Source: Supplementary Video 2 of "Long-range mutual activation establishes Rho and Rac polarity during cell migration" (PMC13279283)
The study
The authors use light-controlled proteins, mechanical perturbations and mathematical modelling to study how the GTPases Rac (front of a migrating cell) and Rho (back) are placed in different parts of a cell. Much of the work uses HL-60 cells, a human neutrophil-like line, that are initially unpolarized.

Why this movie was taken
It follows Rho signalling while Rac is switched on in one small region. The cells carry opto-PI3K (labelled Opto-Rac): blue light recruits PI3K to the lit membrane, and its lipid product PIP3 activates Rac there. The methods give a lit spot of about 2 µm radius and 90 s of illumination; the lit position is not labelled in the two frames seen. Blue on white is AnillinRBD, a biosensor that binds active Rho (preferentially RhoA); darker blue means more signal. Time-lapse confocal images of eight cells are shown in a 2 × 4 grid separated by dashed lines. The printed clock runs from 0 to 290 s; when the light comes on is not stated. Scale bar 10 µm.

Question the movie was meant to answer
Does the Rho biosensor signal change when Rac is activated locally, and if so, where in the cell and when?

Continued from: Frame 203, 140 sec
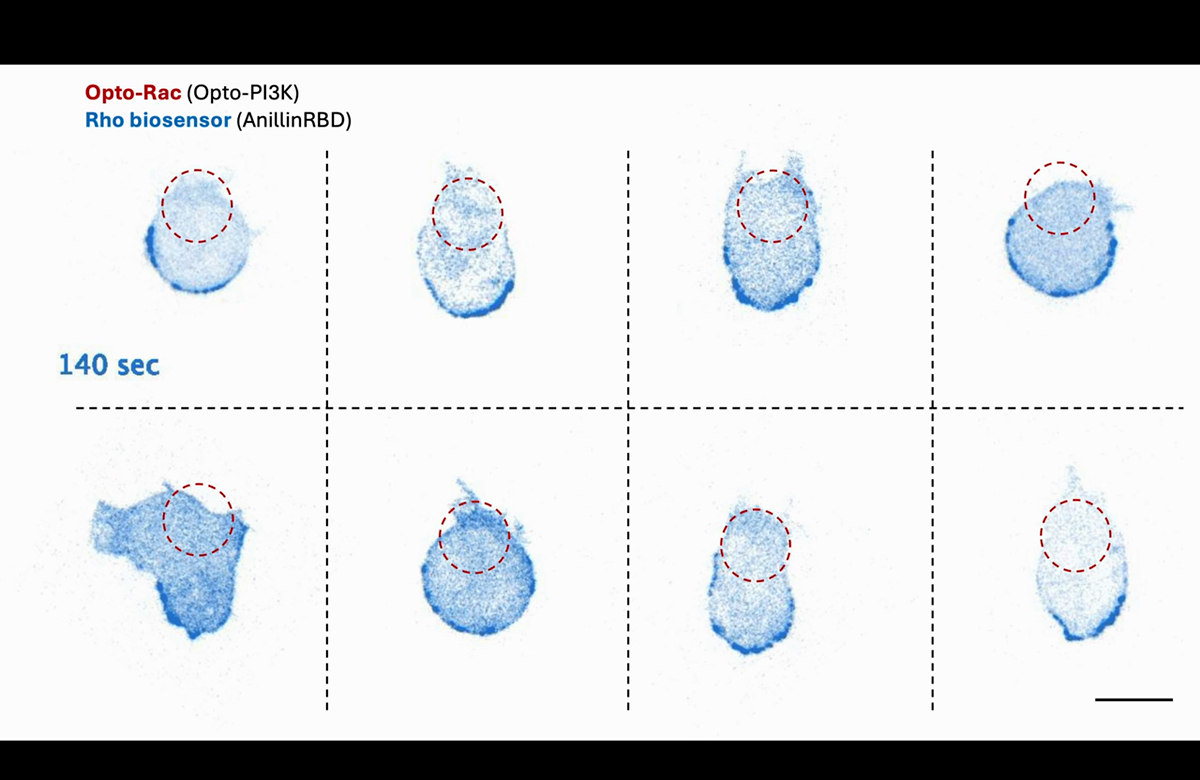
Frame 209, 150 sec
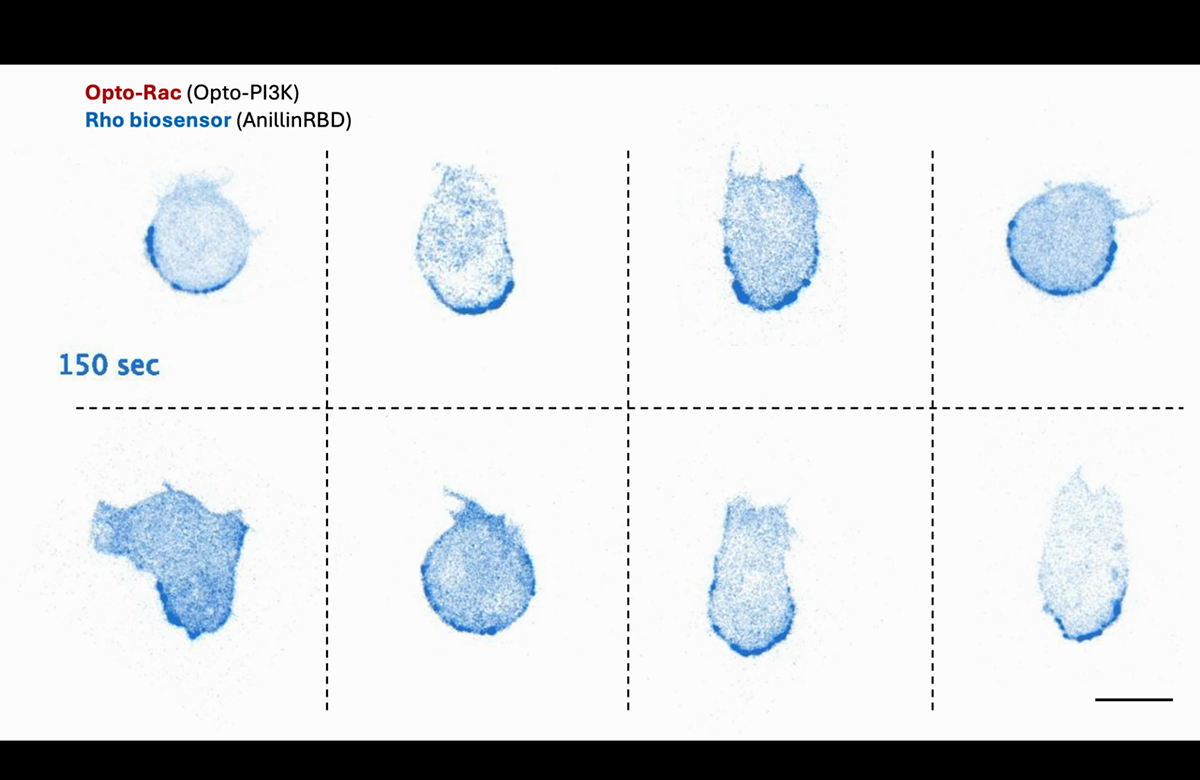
Blue light probably ends here: the target marking disappears at 150 s, about 100 s after it appeared, close to the stated 90 s. The polarity visible now was therefore built under stimulation, and the next frames can test whether it sustains itself. In other work, light-recruited proteins and PIP3 decay over seconds to minutes, so Rac should not stop instantly.

Fronts are still advancing. The last lower cell fills its narrow front into a broad, pale lobe, while AnillinRBD withdraws from its flank and gains beads on the other side of the rear, turning a one-sided band into a cap. Its tapered tip becomes blunter, so the earlier point was not a stable contractile tail. The third lower cell widens its ragged front behind a nearly unbroken rear cap, and the second and third upper cells keep thick rear Rho. The second lower cell still shows little rear gain.

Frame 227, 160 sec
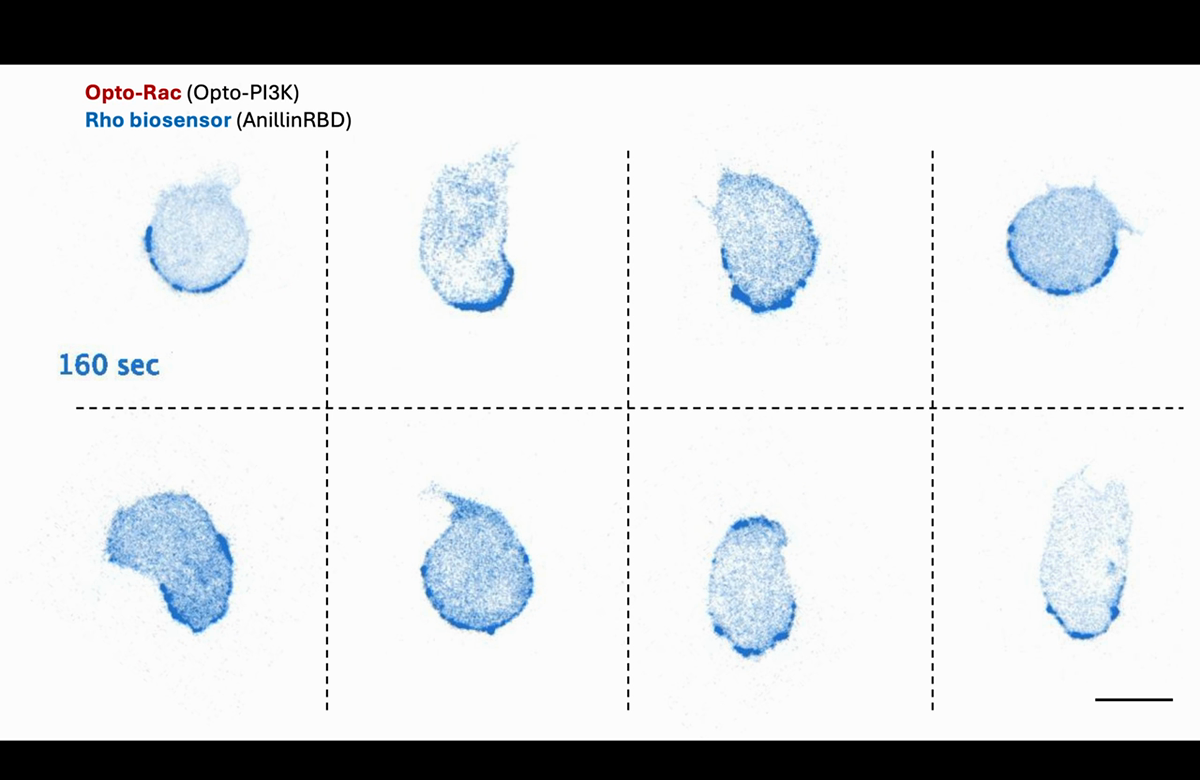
Loss of the light input is probably already releasing Rho from inhibition at the front, which supports stimulation having ended near 150 s. The third lower cell shows this best: its ragged front collapses within about 20 s, AnillinRBD gathers at one front corner and then forms a cap across the former leading edge, while the rear cap breaks into separate clusters. Falling PIP3 and Rac activity would slow actin assembly and let Rho–myosin pull the edge in, although folding membrane could also concentrate sensor.

The first lower cell withdraws its sideways lobe and gains Rho on the opposite flank, where a pointed corner smooths out. The third upper cell rounds off one front corner as Rho beads spread along that side.

Collapse is not universal. The second upper cell stretches its front to a point and extends rear Rho up an indented flank, and the last lower cell keeps its lobe. The second lower cell also keeps a pointed front and only now gains rear Rho, as its rear beads merge into a band. Some polarity therefore outlasts the light, perhaps through residual PIP3 or feedback.

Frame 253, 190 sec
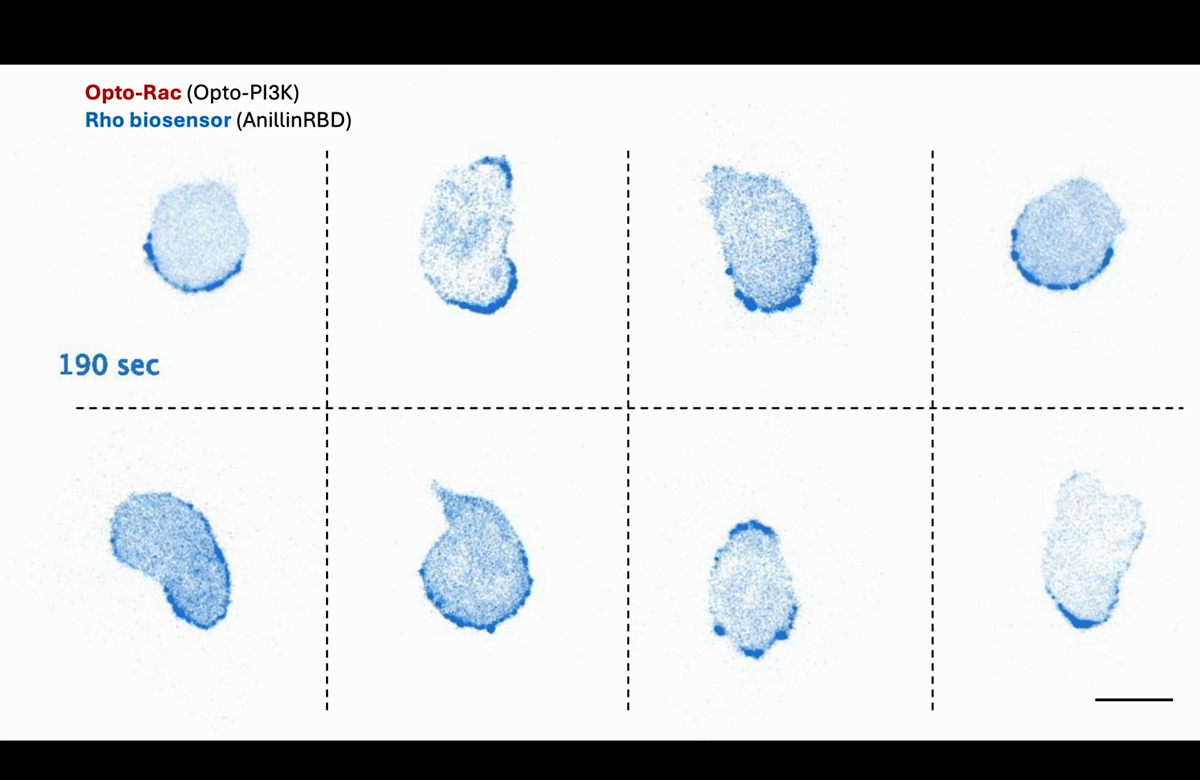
Rho is rebounding at a second Rac-built front, and the change is abrupt. The second upper cell keeps its pointed front until 180 s, with only specks of AnillinRBD near the tip. By 190 s the tip has been pulled in and blunted under a dense Rho cap, leaving active Rho at both poles. Images 10 s apart cannot show whether Rho started the retraction or followed it. The third lower cell's front cap has now lasted about 20 s, so it is not a momentary membrane fold. These different delays probably reflect how long residual PIP3 and Rac feedback hold off Rho.

Rear Rho outlasts front collapse: the second upper cell keeps most of its band, so local feedback may hold it as any protrusion-driven tension falls. Elsewhere it diverges. The third upper cell's rear clusters thin and the first upper cell's flank patch shrinks, but the last upper cell's rear band strengthens and the second lower cell holds its late gain behind a front that is still pointed.

The last lower cell still spreads a lobed, Rho-poor front while its rear Rho condenses at the tail.

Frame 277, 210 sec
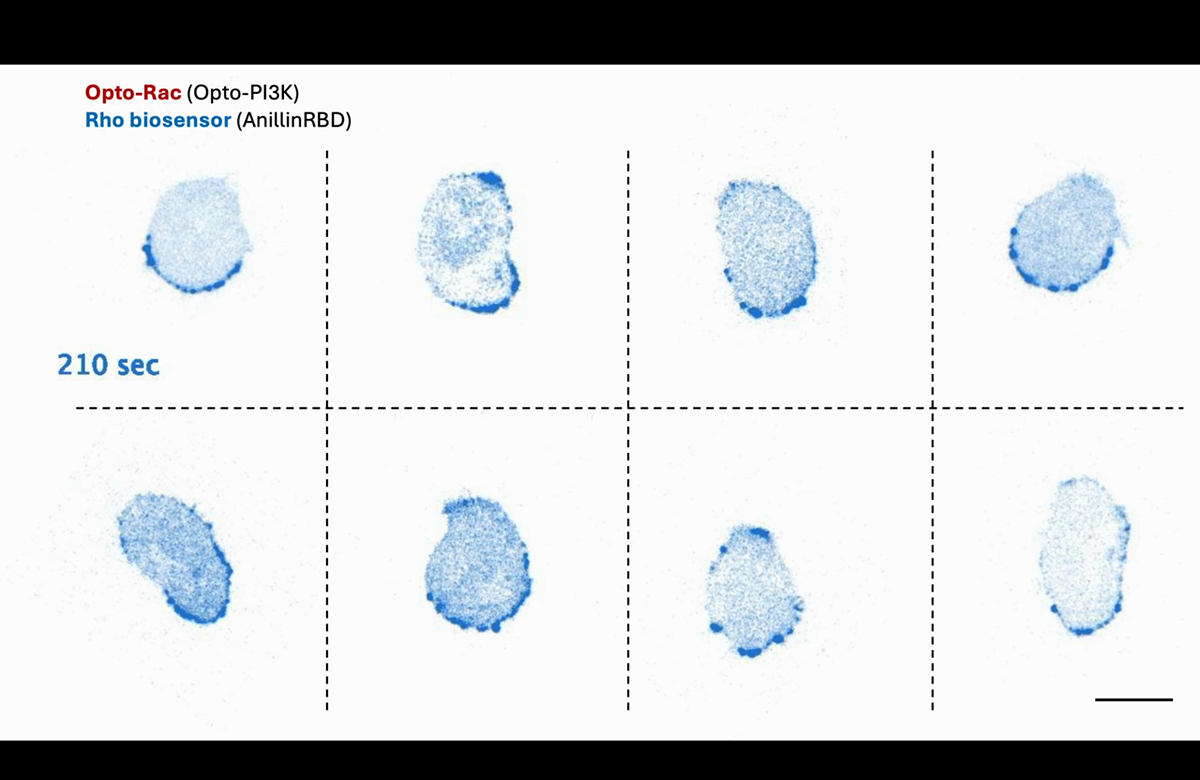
Front collapse is now nearly general about 60 s after the light probably ended, as expected if PIP3 and Rac activity have decayed. The last lower cell, the main holdout, loses its lobes by 210 s and becomes a smooth oval, and AnillinRBD beads its flank where a lobe had spread. The third upper and second lower cells pull in their pointed fronts mainly between 200 and 210 s, with only faint sensor at the blunted edges. Strong Rho rebound is therefore not needed for retraction; fading actin assembly and membrane tension may suffice.

Front Rho is itself temporary: the third lower cell's cap holds at 200 s, then shrinks to a patch, while the second upper cell's compacts into a dense spot.

Rear Rho also fades. The last lower cell's tail cluster splits into beads, and rear bands thin or fragment in both the second and last upper cells. This tempers my suggestion that feedback holds the rear alone: ongoing protrusion probably helps sustain it, though spontaneous turnover contributes.

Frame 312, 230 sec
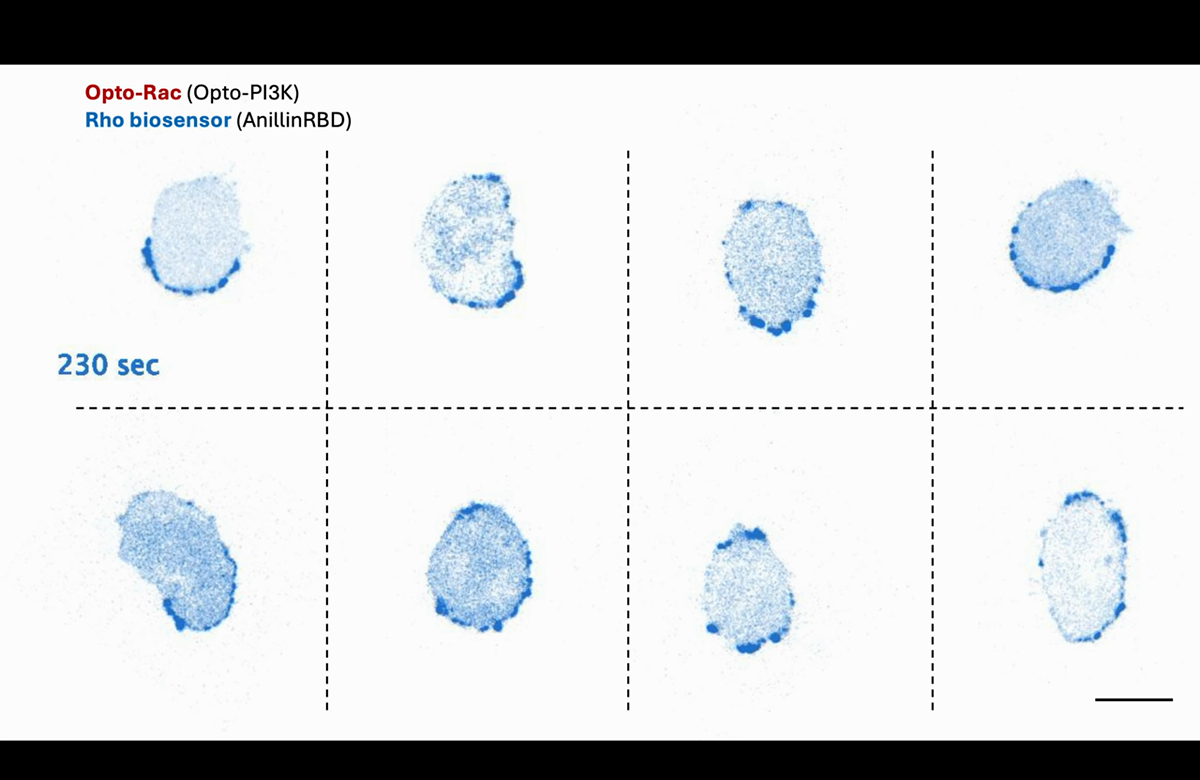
Active Rho is returning to former fronts as they pull back, and the order differs between cells. The second lower cell builds a front patch after its point has gone, as the blunted corner rounds up, so there rebound looks like a consequence of losing Rac rather than the trigger for collapse. In the last lower cell the two overlap: the lobes were gone by 210 s, with beads already along that flank, and the front edge keeps retreating by about 1 µm as AnillinRBD forms a cap over it by 230 s while the tail signal thins. Slackening membrane could also concentrate sensor. Elsewhere the rebound differs in age: the second upper cell's dense front spot breaks into beads, while the third lower cell's front Rho persists and broadens.

Rear fading is less general than I suggested: the third upper cell enlarges its rear clusters while the whole cell shifts backward by about 2 µm. Nor is collapse complete, because the first lower cell keeps a broad, Rho-poor front and a bent body, probably through residual Rac feedback. The first and last upper cells largely keep their rear Rho.

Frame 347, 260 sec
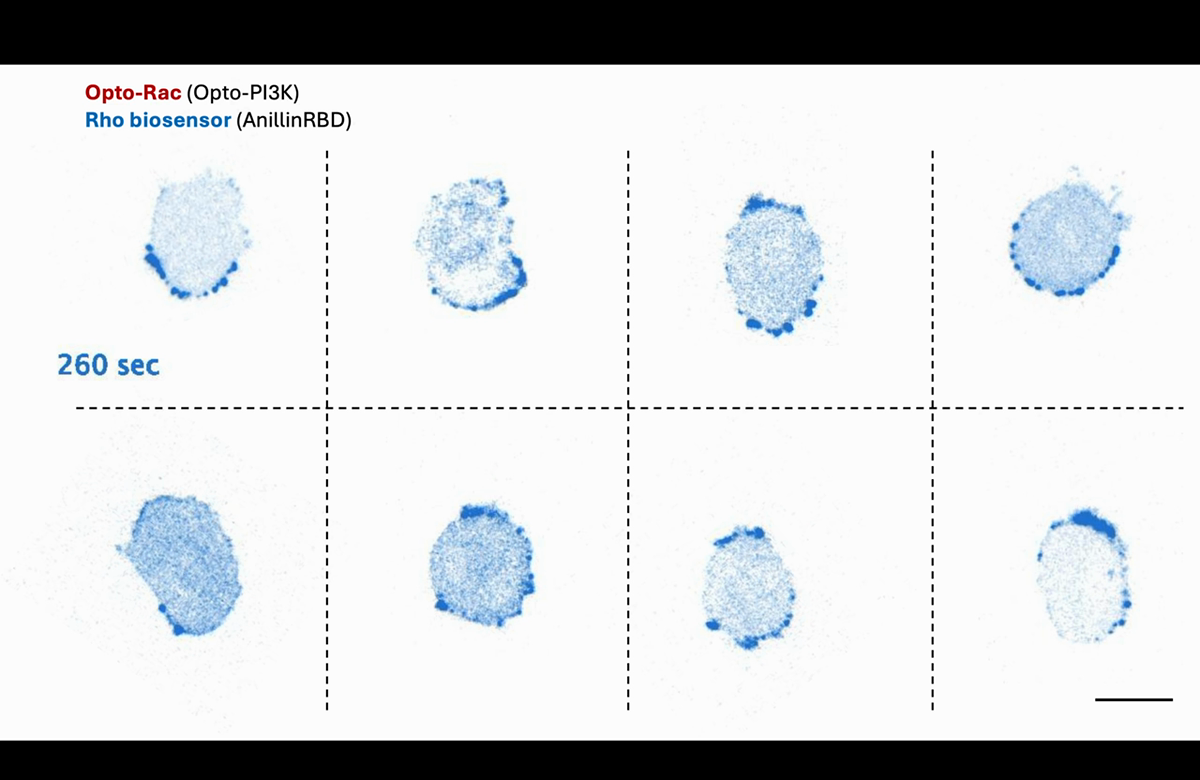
Several cells are now reversing their Rho pattern, with the strongest activity moving from the old rear to the old front. In the last lower cell, the front cap builds at each step into a thick AnillinRBD crescent while the tail loses nearly all its signal, and the cell shortens from that end by roughly 3 µm. Rho that returned after the lobes collapsed may therefore drive further contraction through myosin, although slack, folded membrane could exaggerate the crescent. The third upper cell forms a front patch mostly between 250 and 260 s, some 50 s after its point withdrew, placing rebound after retraction there.

The first lower cell, the remaining holdout, withdraws its broad front, leaving a thin spike, and straightens. Its rear flank Rho fades over the same period, as expected if protrusion had been sustaining it, yet its front gains no strong cluster. Reversal is not universal: the second upper cell keeps its rear band, and the last upper cell's breaks into beads without much loss of signal.

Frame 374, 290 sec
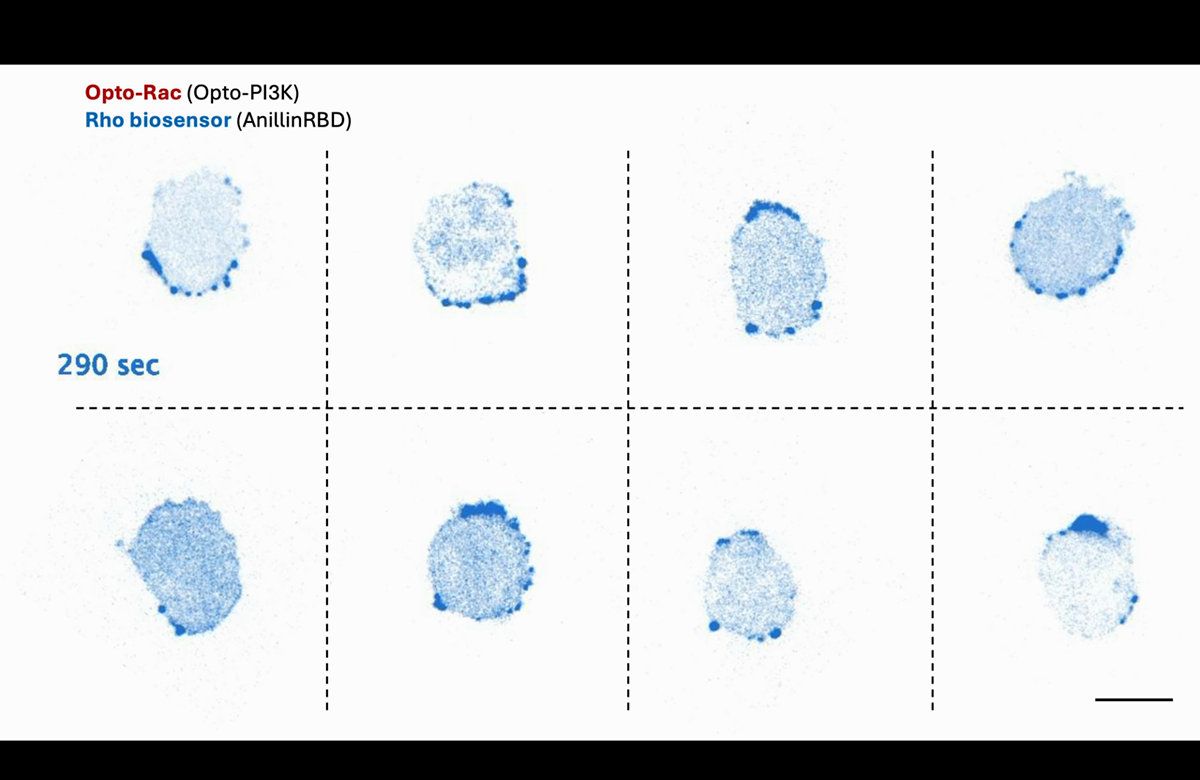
About 140 s after the light probably ended, the imposed polarity is largely dismantled, and Rho is settling differently from cell to cell. Reversal goes furthest in the last lower cell, where the AnillinRBD crescent compacts into a dense front cap while flank beads thin out. The second lower cell thickens its front cap steadily, and the third upper cell joins its front patch into a band as rear clusters shrink, probably through Rho self-activation where Rac has faded. Compacting folded membrane could also make the caps denser.

The third lower cell shows that this state is not stable: its long-lived front cap dwindles by 290 s while its rear line condenses into two spots. The second upper cell keeps strong rear Rho, which breaks into spots on the old flank and spreads along the rear pole as the indentation fills out. The first cell of each row changes little, the lower one still lacking a front cap.

Across the movie, rear Rho rises during protrusion and often fades afterward, favouring a long-range link to Rac, but tension itself remains untested here.

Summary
These neutrophil-like cells place Rac-driven actin assembly at the front and Rho-driven contraction at the rear. Until about 50 s they stayed roughly round, with active Rho in shifting cortical puncta. The target was marked from 50 to 150 s, probably the illumination period. PIP3 made there should activate Rac; by 80 s several cells protruded in the target, and by 140 s most had a Rho-poor front. AnillinRBD meanwhile left most fronts and merged into bands at the opposite pole, where bodies narrowed as expected from Rho–myosin contraction. Averaged over the eight cells, rear-pole signal above the cell interior roughly tripled, peaking around 150–160 s.

After 150 s, probably as PIP3 and Rac activity fell, fronts collapsed at different times, from 160–170 s in the third lower cell to about 260–270 s in the first lower. In a companion recording of a Rac sensor in opto-PI3K cells, front Rac signal likewise outlasted the marking and had mostly gone about 60 s later. Active Rho returned at several former fronts while many rear bands broke up, and by 290 s some cells had reversed their Rho pattern. Rac thus probably suppresses Rho locally and supports it at a distance, though neither Rac, myosin nor tension was imaged here.

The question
Yes: Rho signal changes in two places. It falls at the stimulated front, often after a delay, and rises at the opposite pole. Comparing 50 with 140 s shows both; at 80 s they are only starting. Rear Rho rises in seven cells by 110–150 s and in the eighth, the second lower, only around 170–190 s. The last lower cell is most telling, because its Rho cluster inside the target at 80 s is gone by 140 s, when a band lines its tail. Frames at 190 and 290 s show partial, uneven reversal. The movie answers where and roughly when clearly, to about 10 s because the panels and clock are not perfectly aligned, but how only partly: the third lower cell's rear Rho began rising before the light, no unlit control is shown, and the messenger remains unidentified. In a companion recording, a cell lacking Rictor, part of the tension-sensitive mTORC2 complex (PMC4900667), protruded without forming a broad rear band, so protrusion alone may not suffice.

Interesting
First, former fronts can gain dense Rho caps absent at the start (second upper cell at 190 s; third upper, second and last lower at 290 s). This could be overshoot after release from Rac inhibition: in other opto-PI3K work on HL-60 cells, Rac responsiveness recovers with a half-time near 90 s (PMC10553818), so a spent front may be unusually open to Rho. I am fairly sure of the signal, less of the cause, as folded membrane concentrates sensor; in the companion Rictor-lacking cell, a sensor spot at the retracted front coincides with a dense lump of dyed membrane. Imaging a membrane marker and a Rac sensor alongside would test it.

Second, rear Rho changes from puncta to continuous bands by 140 s and back to beads in several cells by 290 s. Stimulation may merge active patches or flatten small membrane folds. I am moderately sure; super-resolution imaging, with and without myosin inhibition, could separate these.

Third, rear Rho does not scale with protrusion: the last upper cell is flat in the target at 140 s yet has a long rear band that strengthens until about 180 s. Some signal may not need net protrusion, or may outlast it. I am unsure; blocking Arp2/3 while measuring tension would test this.

